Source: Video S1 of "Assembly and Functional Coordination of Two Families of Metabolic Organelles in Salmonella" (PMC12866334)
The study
The authors engineer the bacterium Salmonella enterica serovar Typhimurium LT2, which has its own Pdu microcompartments, to also make α-carboxysomes (protein-shelled, CO2-fixing organelles) from Halothiobacillus neapolitanus, and study how the two kinds assemble and behave in one cell.

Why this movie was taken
It is part of setting up the carboxysomes in this host, together with McdA and McdB, the H. neapolitanus proteins that position carboxysomes. It is a zoomed-in view of live Salmonella. Left panel: CbbL-mCherry (red), the tagged Rubisco large subunit, a carboxysome cargo protein. Middle: sfGFP-McdA (green), the tagged ATPase of the positioning system. Right: merge. Imaging was by lattice structured illumination microscopy; the methods give time-lapses on agar pads at 37°C, one frame per minute, but the interval is not stated for this movie specifically. There are 60 frames and no printed clock. A white scale bar is shown; its length is not given.

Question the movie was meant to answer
How are the carboxysome cargo and McdA distributed in the cell, and how does each change over time?

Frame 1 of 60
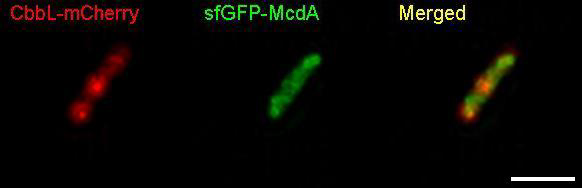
This is a single Salmonella cell that builds carboxysomes from another bacterium, along with the machinery that positions them. CbbL, the Rubisco large subunit, is the cargo that α-carboxysomes pack inside a protein shell to fix CO2. In other work, McdA is a ParA-type ATPase that coats the nucleoid when bound to ATP. McdB on the carboxysome triggers ATP hydrolysis and releases McdA locally, so the carboxysome moves toward DNA where McdA is still dense. That spreads carboxysomes out and helps both daughters inherit them. The movie tests whether cargo and McdA show such dynamics in this host.

At the start, CbbL-mCherry is already concentrated in three regions along the rod: a strong one near mid-cell, another near one pole and a weaker one toward the opposite pole, with dimmer signal between. Each could be a carboxysome cluster or a Rubisco aggregate; fluorescence alone cannot confirm a shell. McdA instead occupies most of the cell's length in a grainy distribution, somewhat enriched toward the ends. CbbL extends beyond it at the poles, which would fit McdA on the nucleoid, though DNA is unlabelled and mCherry blur may contribute. CbbL dominates the merge at mid-cell, possibly reflecting local McdA depletion, but one frame cannot show this.

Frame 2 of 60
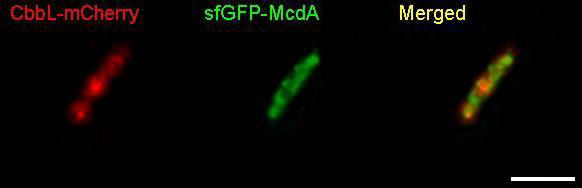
The cargo holds its position while McdA rearranges around it. All three CbbL concentrations sit where they were, so over one interval the Rubisco assemblies behave as large, slow bodies. McdA's fine grain has changed along the whole rod: the patch between the mid-cell and polar CbbL foci is more compact, and the half toward the weaker CbbL focus has a new arrangement of patches.

Individual McdA molecules are small and could unbind, diffuse and rebind within such an interval, so some turnover on the nucleoid is plausible. However, grain this fine also varies with noise and SIM reconstruction, and two frames cannot separate the two. McdA's thinnest stretch lies beside the mid-cell focus, toward the strong polar one, by about 7% of the cell's length; over the focus itself McdA is only about a tenth below its typical level. Bright mCherry in the merge exaggerates the contrast. This weakens the idea of a depletion zone centred on the cargo, although a zone trailing to one side remains possible. There is no end-to-end McdA sweep so far.

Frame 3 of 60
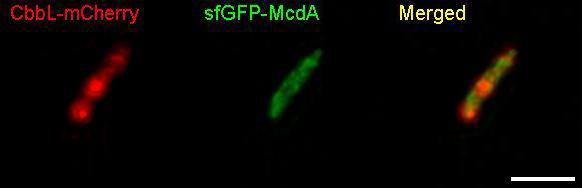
McdA keeps changing along the rod while the Rubisco assemblies stay anchored. The mid-cell, strong polar and weaker CbbL concentrations hold their order and spacing, so there is no sign of cargo being moved or split. The two strong foci look broader and brighter, but recruitment of new Rubisco would be a risky reading because a small focus change could do the same.

McdA has lost the bright patch near the weaker-CbbL pole, and its signal is dimmer and more even, with about equal amounts toward the two ends. McdA may have unbound and redistributed, though the general dimming also fits bleaching or focus drift, and one interval does not make an oscillation.

One feature does persist: McdA stays thinnest just beside the mid-cell focus, on the side facing the strong polar one, as in the first two frames. The strong polar focus lies at the outer shoulder of the McdA zone without a matching dip. If McdB is releasing McdA at cargo, it does so unequally between assemblies, but McdB is unlabelled, and a thin place in the DNA could give the same pattern.

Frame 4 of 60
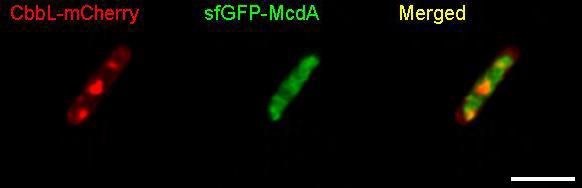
The cargo now resolves as compact CbbL foci within a dimmer pool of CbbL that fills the rod to both poles, probably Rubisco not yet packaged, or assemblies too small to resolve. The mid-cell, strong polar and weaker foci keep their order; the weaker one resolves into a focus nearer mid-cell and a faint patch poleward of it. The whole CbbL image sharpens at once while McdA's texture does not, so a focus change affecting the CbbL channel explains this better than sudden condensation, and frame 3's broader foci were probably defocused. The mid-cell focus has a small lobe, which could be a second carboxysome pressed against it.

McdA is brighter again along the whole rod, so bleaching does not explain its earlier dimming. Its signal stops short of both poles, where dim CbbL caps continue. That supports McdA being held on the nucleoid while CbbL also occupies DNA-free cytoplasm, though DNA is still unlabelled. The strong polar focus lies at the edge of the McdA zone rather than at the pole tip, and still overlaps McdA. McdA's thin stretch beside the mid-cell focus is still there. No polar switching of McdA is evident.

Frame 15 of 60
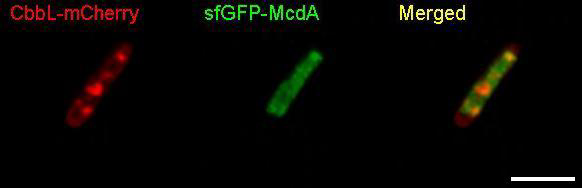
The cargo is not fixed after all: a CbbL focus travels poleward while the mid-cell assembly stays put, so the "anchored" reading from the first frames holds only over short intervals. The weaker focus can be followed away from mid-cell over frames 4-12, by about 14% of the cell's length, fastest around frames 8-10, so this is probably one body moving rather than new assembly near the pole. Meanwhile the mid-cell assembly extends an arm in the same direction, and from frame 12 a faint separate focus sits near where the arm had reached; a small assembly probably detached from the cluster. The strong polar focus shifts slightly inward only over the last few frames. Larger or more crowded assemblies, as perhaps at mid-cell, should move less readily.

McdA still covers most of the rod, its grain and brightness fluctuating without end-to-end switching. It stays bright where the relocated focus sits, which argues further against strong depletion around every cargo. At the opposite end, McdA's edge and the CbbL focus have both drawn back slightly, leaving a longer CbbL-only cap. That fits cargo associated with the McdA zone, though nucleoid movement or cell tilt could do the same.

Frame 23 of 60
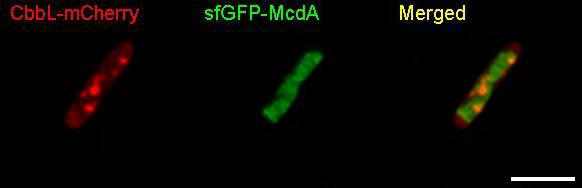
The cargo moves back and forth around an almost stationary mid-cell assembly. The pole-side CbbL focus that had travelled outward returns toward mid-cell by about 7% of the cell's length over frames 15-19, then drifts most of the way out again, while the former strong polar focus edges inward on balance. The small focus beside that one now sits nearer the central cluster, if it is the same object. Such reversals, different for each focus, fit individual assemblies diffusing within limits or loosely tethered in crowded cytoplasm, rather than a steady pull or the whole cell sliding. The mid-cell mass is now a compact focus with a persistent dimmer arm, so it is probably several carboxysomes clustered together.

McdA still covers most of the rod without gathering at either pole. At the former strong-focus end it has spread back toward the pole while the CbbL focus moved inward, so my earlier suggestion that this focus follows McdA's edge is weakened. McdA's waist near the central cargo could reflect local release by McdB, but its outline fluctuates too quickly to establish that. If McdA guides these movements, it does so without an obvious large-scale wave.

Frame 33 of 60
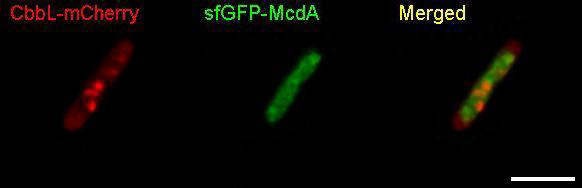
The mid-cell cargo opens into parts while both outer foci close in on it, leaving most CbbL in a cluster around mid-cell. From about frame 26 the single bright mid-cell focus gives way to two, and the middle part grows where a small side focus had joined the cluster. With the former strong polar focus, which has edged inward, CbbL now forms three close, connected parts that persist over several frames, so they are more than flicker. A long cap of diffuse CbbL is left behind them. In the opposite half the pole-side focus dims and moves toward mid-cell over frames 29-33, by more than a tenth of the cell's length, and a fainter patch remains poleward. The dimming could be a focus change and does not show disassembly.

McdA still covers the rod between the CbbL-only caps, without switching poles. Its waist beside the central cargo has largely gone although the cargo remains, so my suggestion of local McdB-driven release there is weakened. If McdA tethers or moves cargo here, it is not producing even spacing; assemblies sticking together probably compete with that. The cell shows no division constriction.

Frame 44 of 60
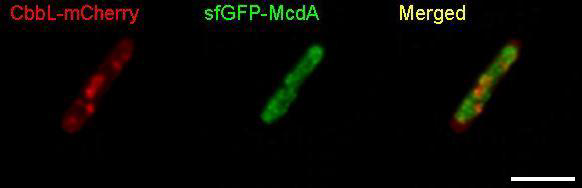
McdA spreads toward both poles faster than the cell grows, while the cargo cluster loosens a little. Between frames 33 and 44 the McdA zone lengthens by about 15% and the cell by only about 3%; much of the change comes around frames 36-37 and it outlasts the flicker. Nucleoid spreading could do this, or a changed focal plane. A faint CbbL patch appears in the former strong-focus cap at the same time, near McdA's new edge. No focus is seen crossing from the cluster to that site, so the patch either assembled there from diffuse Rubisco or came into focus.

CbbL still concentrates centrally, now as one elongated mass with a separate focus toward the former strong-focus pole. In the opposite half a focus has brightened again and drifts slowly back toward its pole, so the gathering at mid-cell was not one-way. The large mass stays nearest mid-cell, consistent with crowding limiting its movement.

McdA's waists appear and move within single intervals, including one now beside the central cargo, so they probably reflect fast local turnover or reconstruction noise. Neither pole switching nor division constriction is evident.

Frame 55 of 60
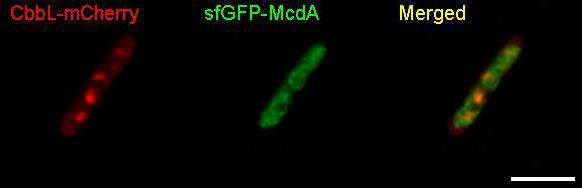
The clustered cargo opens out, and McdA starts to part near mid-cell. CbbL's elongated central mass resolves into two foci from about frame 48. The outer focus first comes back and merges with one of them around frame 49, then separates and moves poleward by about 13% of the cell's length in five frames. By now the three foci are almost equally spaced, but only because the outer one is passing through that position, so this is not yet evidence for McdA-guided spacing. The steady separation does support the mass having been several assemblies; whether each is a shelled carboxysome remains unknown. The opposite half holds only faint, changeable foci.

McdA thins to about 60-70% of its typical level over the brightest central focus in frames 50-53, the most sustained dip at a cargo so far, which could reflect McdB-driven release. It has refilled there by frame 55, and the outer focus leaves toward better-covered rod, as a release-and-follow mechanism would predict, though chance diffusion could too. A sharper cleft has now opened about 8% of the cell's length away, between the two central foci, perhaps where nucleoids are separating. McdB and DNA are unlabelled, and no division constriction is evident.

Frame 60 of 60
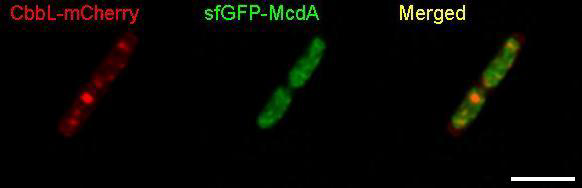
McdA has separated into two zones, probably because the cell's replicated chromosomes are segregating. The cleft near mid-cell persists in the same place while McdA's grain and brightness fluctuate, and deepens from about half of McdA's typical level to about a quarter, so it exceeds the earlier transient waists. At the end the gap spans about 7% of the cell's length and one lobe is somewhat longer than the other. No bright CbbL focus sits in it, and the brightest lies beside it in the shorter lobe, where McdA is at its normal level. That argues against McdB-driven release as the cause and favours McdA following separating nucleoids, though DNA remains unlabelled. Diffuse CbbL continues through the gap, so the cytoplasm is still joined. The cell may be approaching division, but a septum or clear constriction cannot be identified.

The row of CbbL foci is lost: the brightest keeps its place while its inner neighbour dims and resolves into smaller foci, through movement, dispersal or defocus. The outermost foci in both halves move farther poleward. If division follows here, both daughters would inherit CbbL, but the bright foci unequally. McdA shows no pole-to-pole switching over the movie.

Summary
In other work, McdA, a ParA-type ATPase, binds DNA and McdB on the carboxysome releases it locally, drawing cargo across the nucleoid [PMC6328274]. Here CbbL forms compact foci within a diffuse pool, probably unpackaged Rubisco, and McdA covers most of the rod as a fluctuating, grainy layer. If the interval was one minute, as the paper's companion movie prints, the movie lasts about an hour.

Over frames 1-4 three CbbL concentrations keep their order. One then travels poleward (4-12), comes back and drifts out again (12-23). Around frames 26-33 the mid-cell assembly opens into two parts while both outer foci move inward, giving a cluster. From about frame 48 it opens out again, and the outer foci move poleward until the end. The cell lengthens by nearly 30% and its McdA zone by about 40%. A cleft in McdA opens near mid-cell around frame 55 and becomes a clear gap by frame 60, probably as chromosomes segregate; division itself is not seen.

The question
The movie answers this partly. The distributions are clear: CbbL is focal over a diffuse background reaching both poles, while McdA spans most of the cell and stops short of the poles. Their changes also differ. CbbL foci persist and can be followed, moving in and out over tens of frames. McdA's fine pattern changes much more from one frame to the next, without pole-to-pole switching, and finally divides into two lobes. The movie does not show that McdA moves cargo. Over the movie McdA at CbbL foci is no lower on average than beside them; the clearest dip over cargo lasts about four frames (50-53). DNA, McdB and shells are unlabelled. Focus changes, SIM noise and a single cell limit the finer claims.

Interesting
First, McdA splits into two lobes while diffuse CbbL remains continuous through the gap (frame 60). McdA may be reporting nucleoid segregation in a foreign host. I am confident of the gap, moderately so of its cause. Co-imaging a DNA or HU label, and testing a DNA-binding mutant of McdA, would decide.

Second, nearly all bright CbbL foci lie within the McdA zone, while the caps hold mainly diffuse CbbL, and the brightest focus stays in a McdA lobe rather than the gap. Protein aggregates in E. coli collect in nucleoid-free space at the poles or mid-cell [PMC3636022], and carboxysomes in H. neapolitanus lacking McdB become nucleoid-excluded polar clusters [PMC12204374]. McdA and McdB may therefore be retaining cargo over the nucleoid here. Confidence is moderate. Compare focus positions without McdA, without McdB and with an ATPase-dead McdA, using electron microscopy to confirm shells.

Third, clustering is reversible (frames 26-60), and McdA does not visibly oscillate at this frame interval, unlike McdA in the cyanobacterium S. elongatus. In H. neapolitanus, weakening the McdA-McdB bond leaves a single cluster positioned over the nucleoid but not partitioned [PMC12204374]. The cell here may sit between those states, with adhesion between assemblies competing with positioning, or component ratios may be unbalanced. Confidence is low. Titrate McdA and McdB and track foci in three dimensions across many cells.

